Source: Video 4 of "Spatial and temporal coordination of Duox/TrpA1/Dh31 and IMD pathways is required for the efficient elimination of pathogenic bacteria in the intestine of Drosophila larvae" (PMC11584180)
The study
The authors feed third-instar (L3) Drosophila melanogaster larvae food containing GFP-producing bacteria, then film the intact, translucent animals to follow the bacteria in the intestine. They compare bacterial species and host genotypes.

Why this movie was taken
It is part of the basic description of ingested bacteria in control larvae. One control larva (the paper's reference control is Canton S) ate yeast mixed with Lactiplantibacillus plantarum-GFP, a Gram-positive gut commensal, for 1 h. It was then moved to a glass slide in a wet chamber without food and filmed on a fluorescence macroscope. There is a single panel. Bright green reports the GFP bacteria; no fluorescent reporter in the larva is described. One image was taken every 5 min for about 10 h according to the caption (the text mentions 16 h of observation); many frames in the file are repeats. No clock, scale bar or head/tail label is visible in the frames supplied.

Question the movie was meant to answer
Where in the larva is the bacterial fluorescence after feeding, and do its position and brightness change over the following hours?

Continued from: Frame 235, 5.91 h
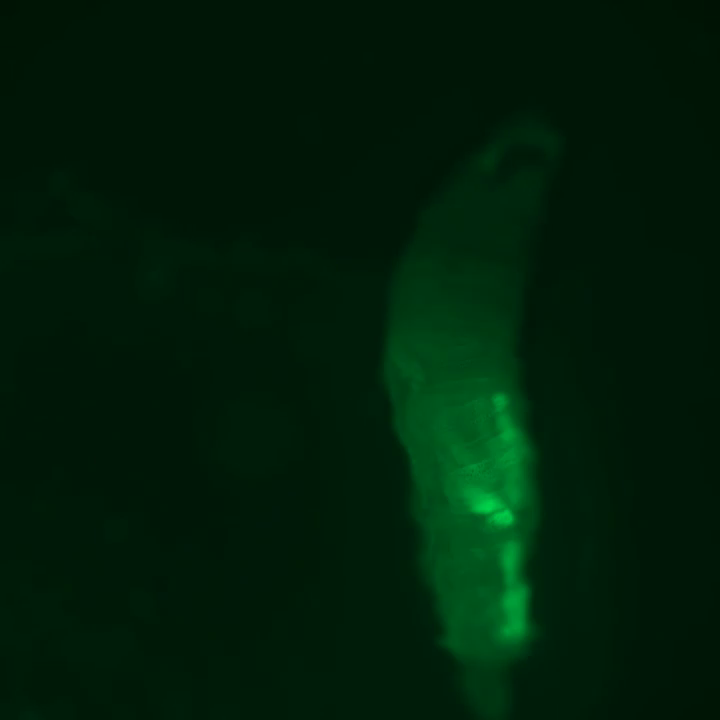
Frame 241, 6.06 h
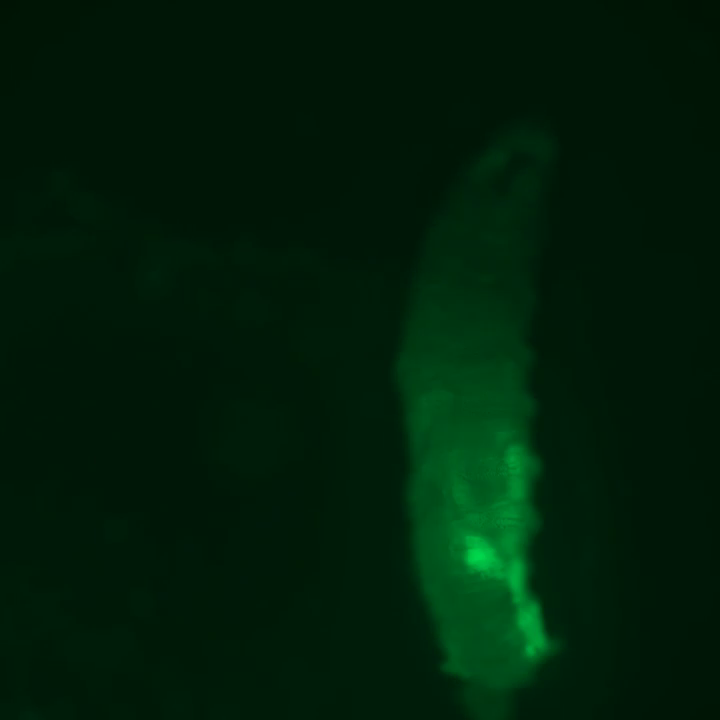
The larva lengthens its trunk in one step, and its gut slides back tailward with *L. plantarum* in the same segments. The curved segment's mass and the flank band's headward end both travel well tailward, while the strand's tip shifts only slightly. This reverses the previous movement and again fits mobile midgut loops sliding past a hindgut anchored at the anus, though bacteria stuck to the tail cuticle would also move little.

The dark gap closes and a tapering labelled bridge again joins the mass to the strand. Its return strengthens the case that the curved segment feeds the strand, but the flank band also converges there, so overlap remains possible.

The mass loses its oblique dividing line and the band's knob dims, while fine transverse rows, probably denticles, cross the band. Rolling and cuticular overlay explain these changes without emptying. The strand narrows and its pointed bulge returns, supporting a postural origin; I see no clear expulsion. The summed signal does not fall further in this step, but it is now about 40% below its level near 3 h, so some slow loss, or deeper burial, has taken place since then.

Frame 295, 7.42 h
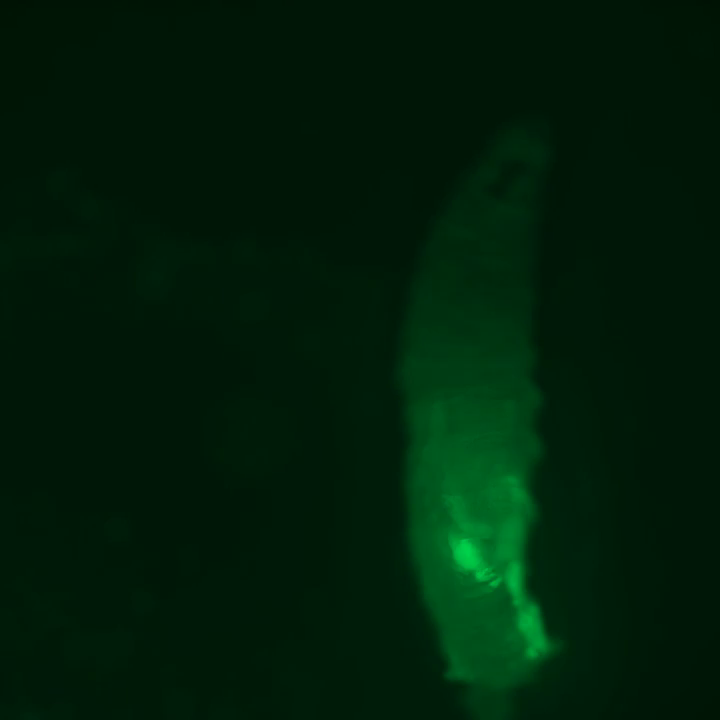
The gut holds *L. plantarum* in the same posterior segments while the larva alternates between two kinds of pose. When the trunk is longer (6.36, 6.67 and 6.97 h), the curved segment slides tailward and stretches into an oblique tube, with its headward limb clearly continuous with it. When the trunk creases (6.51 and 6.82 h), its contents look like a compact mass lying further headward. Because both states repeat, body-wall movement explains most of this, though visceral muscle may be kneading the contents as well. By 7.12 h the load is a broad bright mass.

At 7.27 h the trunk shortens and the curved segment becomes a narrower, dimmer tube that tapers straight into the tailward strand. That looks like emptying, but by 7.42 h the compact mass is back, so it was probably posture or depth.

The flank band also changes with pose: it fades in the long poses and regains a long bright headward stretch at 7.27 h. Compared between similar long poses, its signal hardly falls across the interval, so further emptying is not shown here. A faint arch between the two limbs hints that they are one loop.

By 7.42 h, sharp oblique lines slice the mass's tailward end, more like overlying denticles or folds than gut constrictions. The strand and its tip persist, without visible expulsion, which fits retention rather than steady passage.

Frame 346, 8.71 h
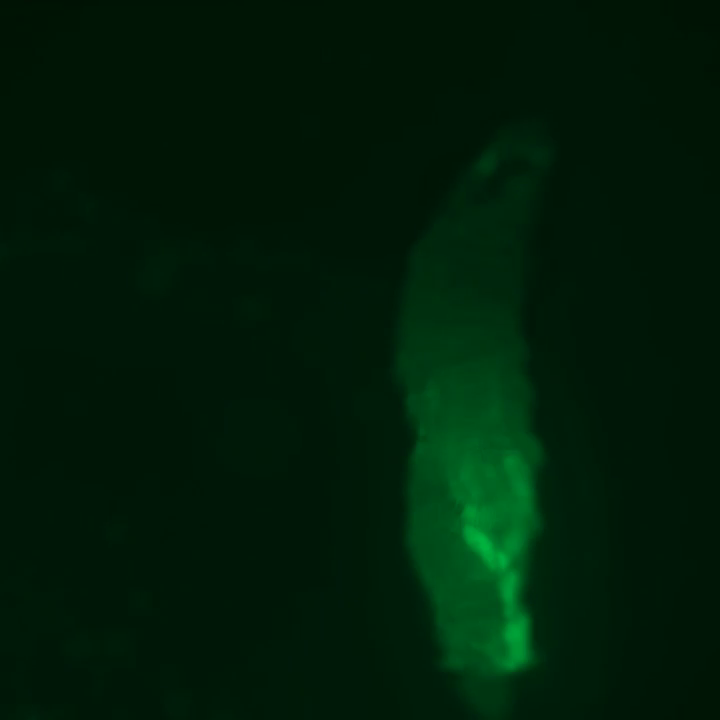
The gut still retains *L. plantarum* in the posterior segments, and its curved segment keeps changing shape with pose. Its mass is compact at 7.63 h, slides tailward and stretches obliquely by 8.08 h, shows divisions at 8.28 h, then returns headward by 8.48 h as the rear trunk shortens. This back-and-forth suits a mobile midgut loop carried by body-wall contractions, perhaps with visceral muscle kneading its contents.

By 8.71 h the trunk has creased and the mass is a narrower, dimmer tube tapering into the tailward strand, whose end is broader. Visceral muscle may have pushed some bacteria onward, but the segment looked just like this at 7.27 h and had its bright mass back at 7.42 h, so posture or depth is the likelier cause. The flank band meets the same point in a Y, so one arm must overlap the other.

The flank band shows short bright stretches at 7.85 and 8.08 h, but its whole signal falls by about a fifth to a quarter between similar poses, so slow emptying of this limb becomes more plausible, with depth as the rival. The strand's bulge nearly vanishes as the tail re-poses, without visible expulsion. Signal persisting near nine hours still favours retention, while one dimmer pose does not establish killing.

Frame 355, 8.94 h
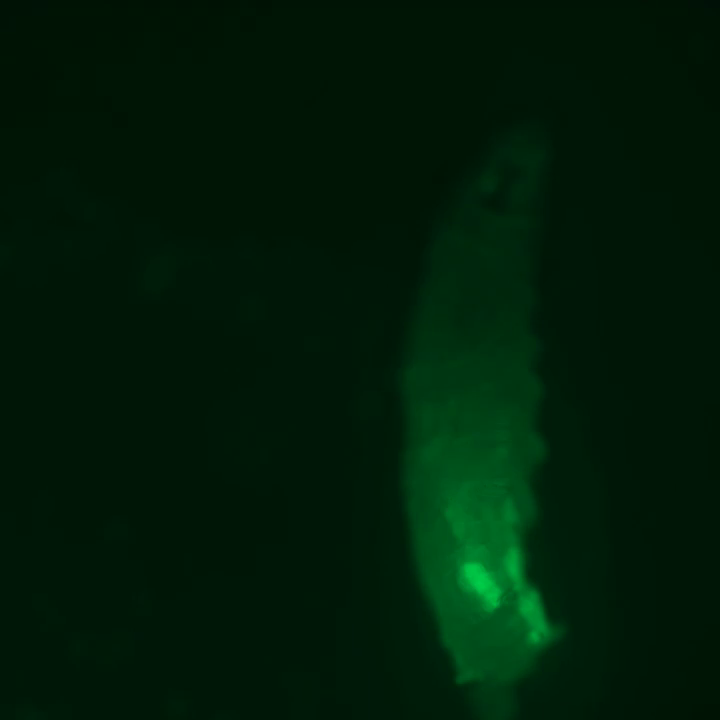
The larva re-poses and its gut regains a bright, compact mass of *L. plantarum* in the curved segment, so the dimmer tube at 8.71 h was, as at 7.27 h, probably posture or depth rather than onward emptying. In the first step, the trunk crease disappears, the mass slides tailward and the strand tilts outward with its pointed bulge restored.

In the last step, the larva barely changes pose; the fine dark lines across the mass vanish while similar lines appear in the gap beside the strand. This fits denticle-bearing cuticle sliding over the gut, not muscle dividing the contents.

The mass is now separated from the strand, whereas the flank band runs almost directly into it. A faint arch also links the two limbs headward, so the curved segment may reach the strand through the flank band, weakening my direct-bridge reading. Overlap remains possible.

I see no expulsion. The mass is about as bright as in earlier hours, which supports continued retention there, but the flank band carries only about 40% of its signal near 3.2 h. A fading confined to some limbs fits slow emptying or deeper burial better than even bleaching.

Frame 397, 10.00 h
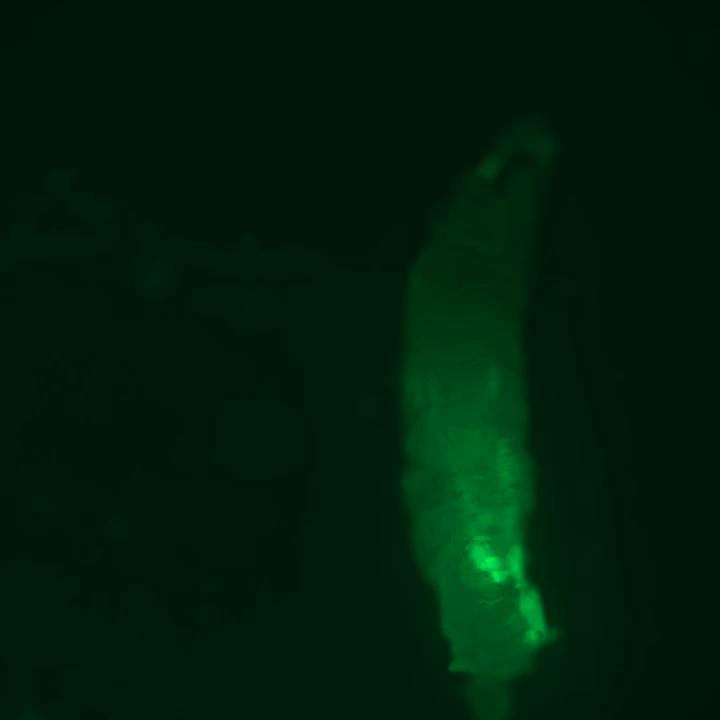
The larva keeps *L. plantarum* in the posterior gut to the end, with small re-poses and no visible expulsion. The curved segment's mass stays compact until about 9.47 h, shifts headward and looks fragmented at 9.65 h, then becomes a smooth oblong again by 9.70 h. By 10.00 h the trunk has changed pose, and the mass again lies headward, now close against the flank band. Fine rows cross the trunk and mass, so sliding cuticle explains the divisions at least as well as visceral-muscle constriction. An arch between the limbs is clearest at 9.12 h, strengthening the one-loop reading, but the route into the strand remains unresolved. A spot beside the mouthparts, seen on and off since 0.91 h, is clearer in several of these views; it is probably an autofluorescent mouthpart structure.

Across ten hours, the visible load left the mid-body loop within about two hours and then stayed in posterior segments, probably posterior midgut and perhaps hindgut. The summed gut signal fell by about 40% between 3 and 6 h and changed little afterwards, while the brightest mass kept its intensity. This favours early passage followed by retention with partial loss over wholesale killing, although GFP can outlast viability and growth could offset loss.

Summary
The larval gut is a coiled epithelial tube whose visceral muscle moves luminal contents, while body-wall contractions displace the whole tube. At 0 h, *L. plantarum*-GFP fills a U-shaped mid-body loop, and only faint signal lies behind it. The loop's signal halves between 0.15 and 0.61 h, then a connected flank segment brightens. By 1.67 h the loop is reduced to remnants, and by 1.97 h to haze. Transfer by visceral muscle explains this shift best because it persists through many postures. Transfer alone is not enough, because the summed visible signal first halves and then rises roughly fourfold by 2.3 h; depth, or GFP brightness, must change too.

A strand first reaches the tail between 1.82 and 1.97 h, and by 2–3 h a parallel limb and a curved segment also carry label. From then to 10 h the bacteria stay in these posterior segments, probably posterior midgut and perhaps hindgut. Brightness shifts among the segments, and much of this reverses as the larva lengthens, shortens or rolls, so posture causes most of the short-term change. Beneath it, the flank band slowly fades to less than half. Sharp lines across the gut are probably overlying cuticular denticles. No expulsion is visible.

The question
Partly answered. The bacterial signal starts in a mid-body gut loop (0.00 h), reaches the flank segment by 1.67 h, and occupies the posterior third or so at 3.94, 6.06 and 10.00 h. Its position therefore changes early, then stays broadly stable for about eight hours. Its brightness does change: the summed gut signal peaks at 2.3–3 h, falls by about 40% by 6 h, and then stays within a narrow, slightly declining range. The head's glow is steady after 2 h and the brightest mass keeps its intensity, so even bleaching is an unlikely cause.

The movie does not establish exact gut regions, bacterial numbers or viability. Rolling, depth and overlapping limbs alter the signal, GFP can outlast living cells, and growth could offset loss. Fresh views come only about every nine minutes, so they miss peristalsis and single defecations. This is one larva.

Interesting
1. Transit appears to have two phases: the loop empties within about two hours, then posterior contents are largely retained. Without food, nothing new pushes contents along; weak motility in a larva that stays in place could also contribute. I am fairly sure of the pattern, not the cause. In the study's movie of a larva given hCGRP, a bright *L. plantarum* mass instead stays well forward for at least 6 h, so passage from the front is something the host can stop. The early dip in signal might also mark passage through acid gut (below pH 3 in larvae [PMC2933646]), where GFP would dim; that is a guess. Compare refed and unfed larvae, tracking an inert, pH-insensitive dye and regional colony counts.

2. The tailward strand persists from about 2 h to 10.00 h. It could be hindgut retention, implying slowed defecation, since fed larvae defecate about every 38 s [PMC4244571], or bacteria stuck to the cuticle. The pointed bulge where it ends was there before any label arrived, so it is anatomy, not a pellet. In the study's low-dose *Bt* movie, a rounded bright mass appears on the outside near the tail; none appears here. I moderately favour hindgut, also because the strand moves less than the loops. Rinse larvae, image them ventrally, then dissect.

3. A small bright spot beside the dark mouthparts is visible from 0.91 h, comes and goes with head pose, and is clearest after 9 h. Larvae in two of the study's other movies show a bright bar in the head throughout, so an autofluorescent mouthpart structure is likelier than regurgitated bacteria. My confidence is moderate. Film larvae fed unlabelled bacteria.

